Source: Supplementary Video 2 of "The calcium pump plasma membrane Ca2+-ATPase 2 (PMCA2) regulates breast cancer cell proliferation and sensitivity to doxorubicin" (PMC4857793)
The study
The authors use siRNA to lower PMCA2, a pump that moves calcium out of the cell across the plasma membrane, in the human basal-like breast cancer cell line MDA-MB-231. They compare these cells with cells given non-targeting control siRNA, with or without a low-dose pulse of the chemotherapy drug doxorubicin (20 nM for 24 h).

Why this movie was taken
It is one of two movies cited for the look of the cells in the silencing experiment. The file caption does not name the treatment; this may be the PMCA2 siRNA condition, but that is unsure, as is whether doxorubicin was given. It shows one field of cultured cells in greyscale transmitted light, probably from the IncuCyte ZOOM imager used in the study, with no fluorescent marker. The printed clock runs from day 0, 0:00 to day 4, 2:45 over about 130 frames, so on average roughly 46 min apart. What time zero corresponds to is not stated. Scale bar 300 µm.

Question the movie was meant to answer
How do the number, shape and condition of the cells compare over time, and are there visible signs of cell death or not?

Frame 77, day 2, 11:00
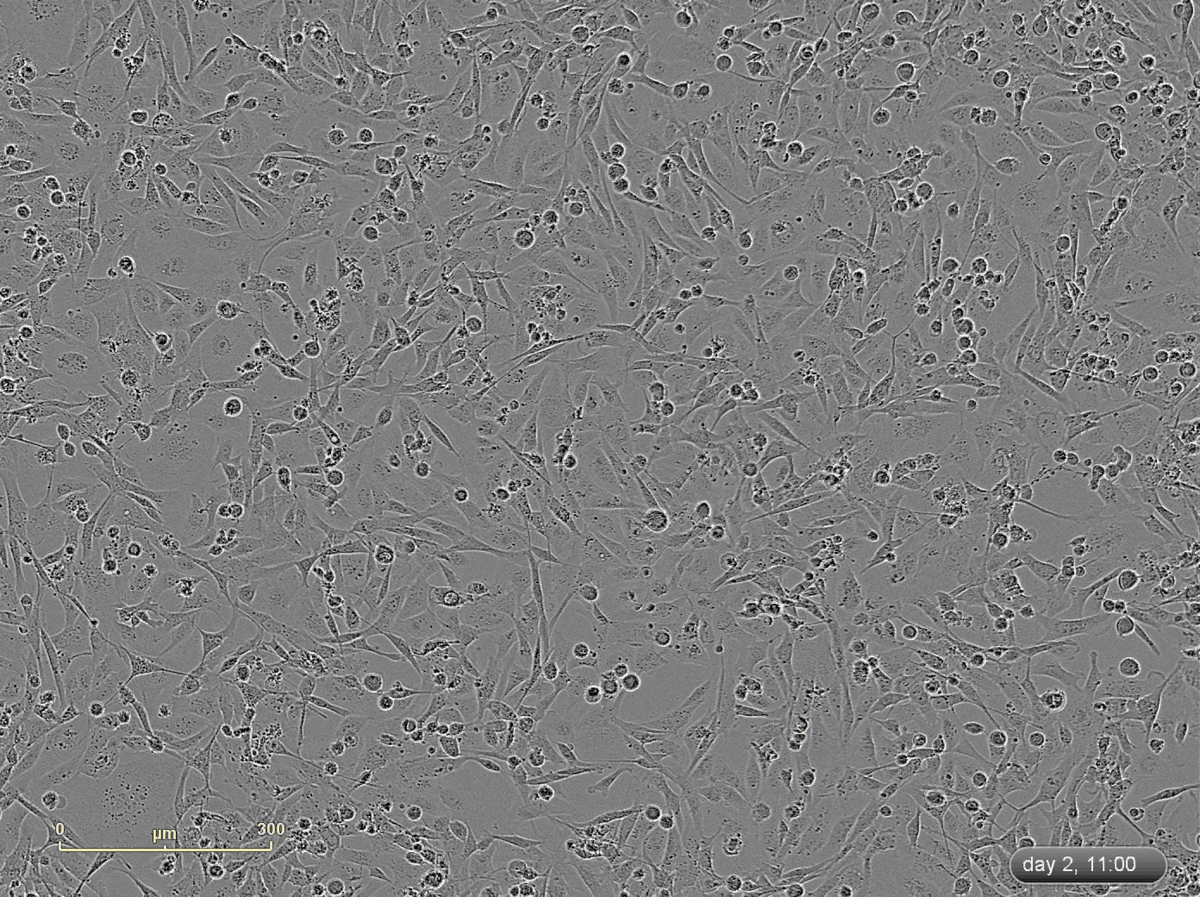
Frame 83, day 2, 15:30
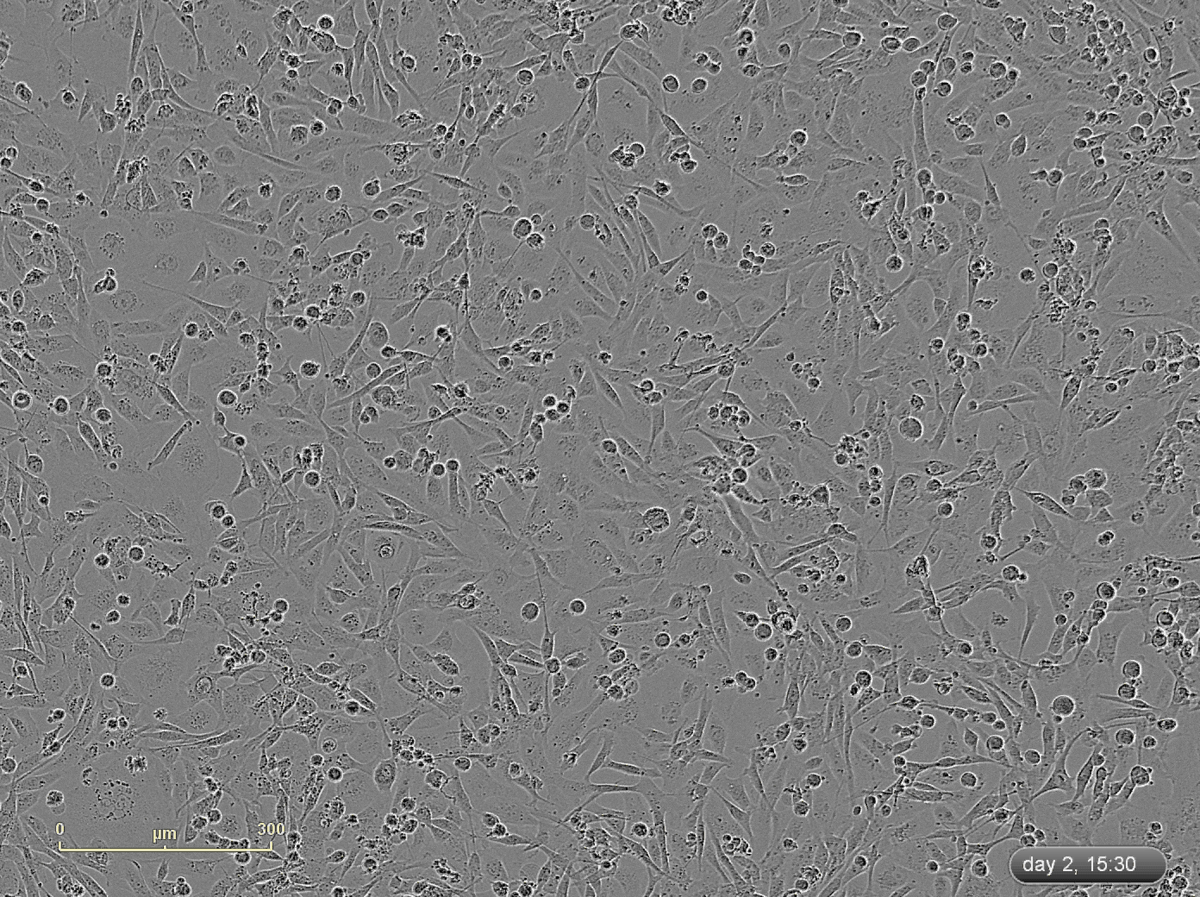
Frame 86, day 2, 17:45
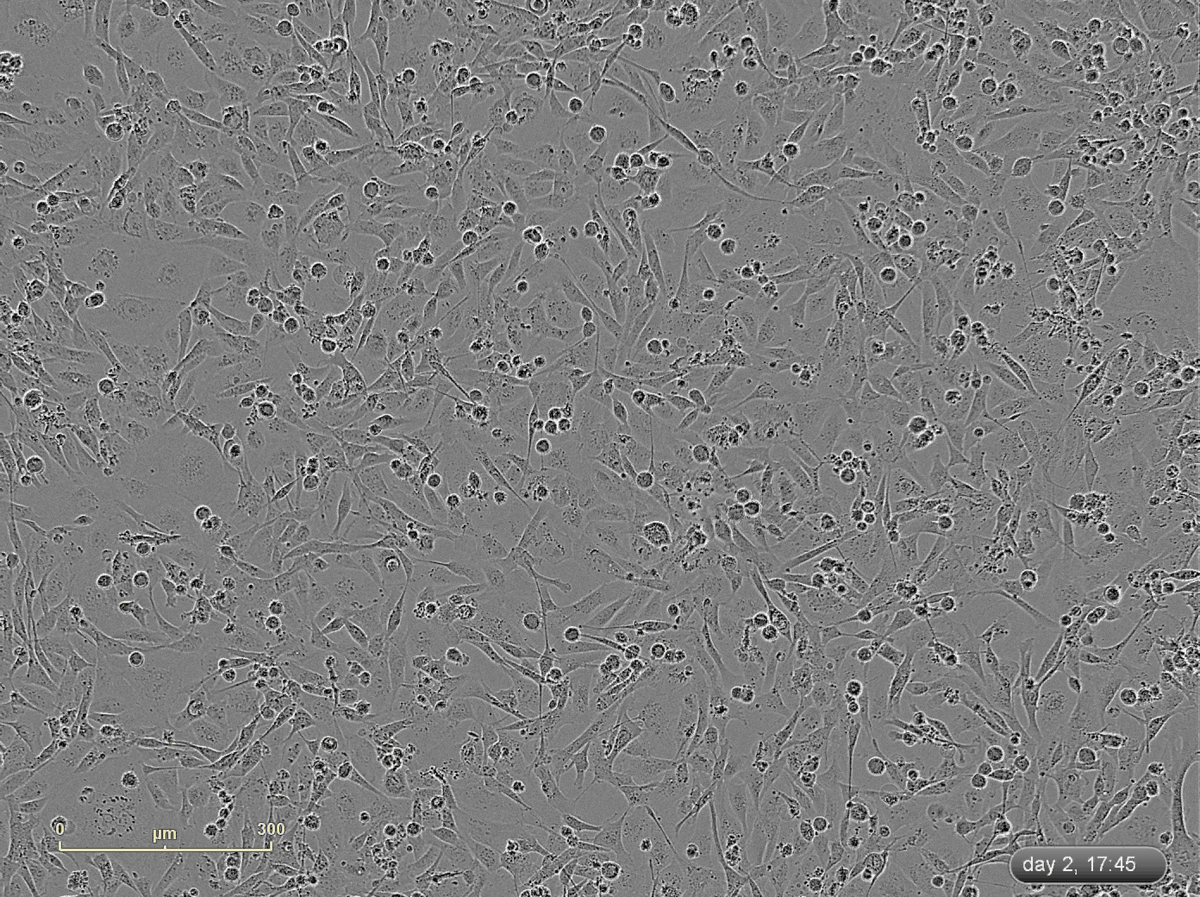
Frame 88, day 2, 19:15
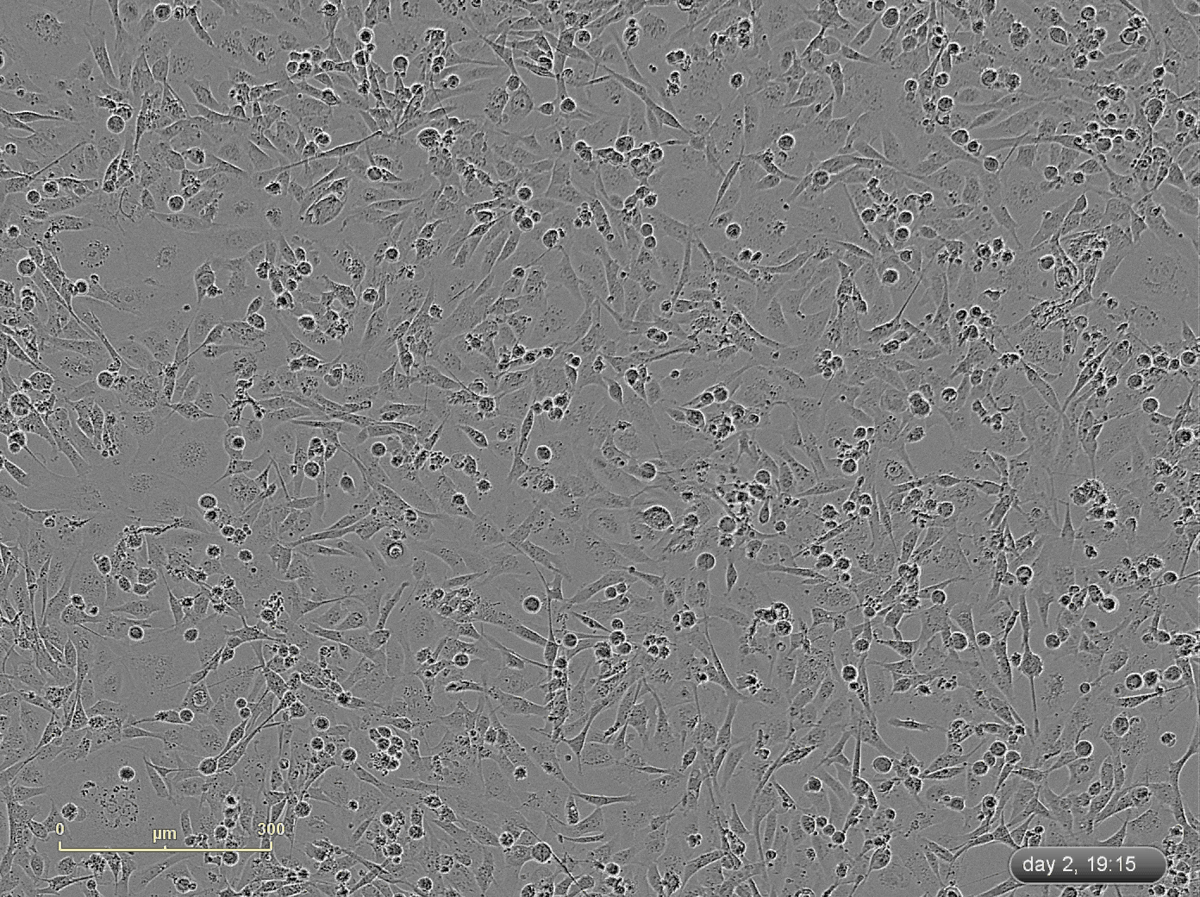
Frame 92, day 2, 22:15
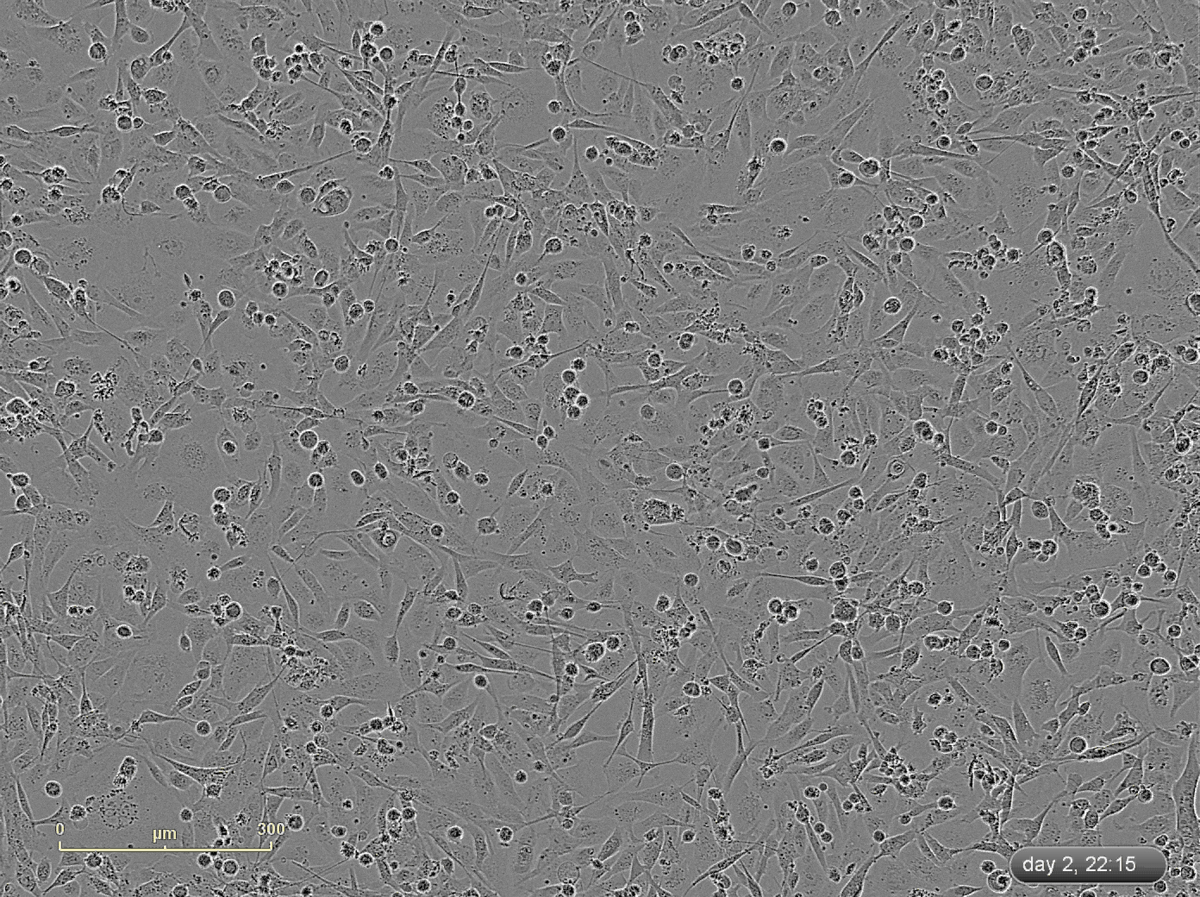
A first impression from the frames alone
One site goes through splitting, re-fusion, a granular lobed stage and a smooth sphere again over about 15 hours. Seen: the notes report one sphere at day 2 10:15, several dumbbell-like bodies at 11:00 and one large sphere with a round partner at 11:45. The contact sheets keep a large object within about a cell diameter of this spot: large sphere at frames 81 and 83, lobed and granular group at 85 and 86, compact granular ball at 88 and 92, large smooth-rimmed granular sphere at 96. Earlier notes read the lobed stage as death. Established: apoptotic fragments rarely recombine, while furrows can form, relax and leave a multinucleate cell. Inference: this may be one very large cell that failed cytokinesis, went through violent cortical blebbing and rounded again, so survived a state that looked terminal. The link between separate notes is mine and rests on position. It could also be several cells packed together, one engulfing another, or a new cell rounding up on a clump.

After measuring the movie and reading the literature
Giant cell splits; its pieces later break up
At this one site a very large breast cancer cell rounded up and split into parts that stayed separate, these and a neighbour later broke up, and the round ball that followed collapsed into two dark lumps, so one cell splitting, re-fusing and surviving is not supported, although no death marker was used.

The decisive markers are missing: nothing in this movie labels DNA, caspase activity or membrane. Mitosis, apoptosis and fusion are therefore inferred from shape, at one site, at 45 min steps.

The first reader joined separate stills by position into one giant cell that failed to divide, blebbed and rounded again. The site is continuous and can be followed through all 33 frames from 75 to 107, but one cell does not run through it.

A very flat cell rounds up at frame 75 to about 38 µm and is a chain of lobes at frame 77. From 78 to 85 there are two touching bodies. A bright rim between them exceeds the 95th percentile of chords through 54 single spheres in 7 of 8 frames. The larger body stays about 30 µm. So the supposed re-fusion did not happen. Whether the split was unequal is less sure, as the smaller body is poorly fitted. A flat cell lies under the pair, and a blebbed body takes its place at frame 84, before the larger sphere breaks up at 85-87. The granular stage holds material from several bodies.

By frame 90 the pieces form one ball, which lasts 11 frames. One check went against my first reading: the ball's interior texture lies at the 54th to 89th percentile of ordinary spheres, and the ring finder accepts it as a sphere. Texture cannot say whether it is remains, a cell filled with corpses or briefly an intact cell. What follows is clearer: in 7 of 7 frames from 101 to 107 it is two lumps with texture at the 91st to 100th percentile. The reader's window stopped at 96, before this. A flat granular cell beside it probably rounds up at 113-116, which shows how easily position could link another cell into the chain.

I hold about 60% for abnormal division followed by break-up of progeny and a neighbour, 17% for engulfment by the flat cell, 8% for brief joining of pieces and 5% for the survival story.

Video 1 has one similar-looking sequence, chosen by eye, so no rate and no treatment effect can be claimed. Treatments are unlabelled.

The source paper cites the movies in one sentence on cell death; figures 5 to 8 and the supplement show no cell fates. The nearest paper opened reports aberrant divisions, giant cells and their apoptosis in doxorubicin-treated MDA-MB-231 cells. Recovery with coalescing fragments is in print for HeLa cells but is not seen here. Nothing new is established.

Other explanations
1. One cell fails cytokinesis, re-fuses, blebs and survives (first reader): about 5%. For: continuous site; ball passes as a sphere by ring and texture. Against: two rimmed bodies in frames 78-85; a separate neighbour changes first (frame 84); the ball ends as two lumps in 7 of 7 frames.
2. A flat neighbour engulfs the pieces, so the ball is corpses inside, or a live corpse-filled cell: about 17%. For: a flat granular cell touches the ball in frames 91-100; taut edges at frames 94-100. A sphere then rounds up from that cell's place at frames 113-116, beside the lumps, so this neighbour may have lived. Against: no engulfing edge resolved.
3. S survives and fuses with, or eats, B's pieces, then collapses: about 8%. For: a disc-like inclusion in the ball at frames 96-100; ball larger than S. Against: contact looks the same in projection.
4. A new cell rounds up at or on the clump in frames 90-96: about 5%. For: ordinary texture; a random point has a large sphere within 20 px in 3.5% of five-frame windows, and spots that held one do again 9-21 frames later in 24% of cases, persistence included. Against: no arrival seen frame by frame.
5. Drift, focus or splicing: about 1%. Remainder, about 4%: none of these.

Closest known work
All read as passages, not in full.
PMC7352336 (opened), nearest: MDA-MB-231 with nanoparticle-bound doxorubicin; mostly aberrant or multipolar divisions, giant cells, time-lapse showing giant cells undergoing apoptosis. Differs: nanoparticle drug, DNA and caspase assays; doxorubicin here unknown.
PMC12128980 (opened): multipolar division followed by apoptosis or fusion of progeny in lung cancer cells; CDK2 inhibitors, FUCCI reporters.
PMC6721694 (opened): cytokinesis failure, fusion, multipolar division and apoptosis of polyploid cells after heat.
PMC6170572 (opened): apoptotic HeLa fragments coalesce and cells recover after drug washout; the idea nearest the first reader's, but no spreading or recovery is seen here.
PMC5505699 (opened): mitosis-driven entosis with inner-cell death.
Left as new: nothing established; only an undecided coalesced ball lasting about 8 h at one site.

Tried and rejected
Withdrawn from my first draft: that interior texture shows the ball never became a normal sphere. Against 54 reference spheres it does not. Also softened: unequal division, because S fits are poor and reach B's size at frames 82-83.
Rejected: re-fusion by frame 78 (separate fits, rim between bodies). Not supported: survival, since the ball becomes two lumps in frames 101-107; small dark bodies remain near there at frames 108-111 but I could not follow them with certainty. The sphere at frames 113-116 is best read as the adjacent flat granular cell rounding up, by position only.
Too poor to use: the automatic search for very large spheres (5 events main, 7 Video 1, several false hits), ring fits of touching bodies, texture area in a fixed circle, which includes neighbours. The ring finder did find this site at frames 75-76, 78-85 and 95-100.

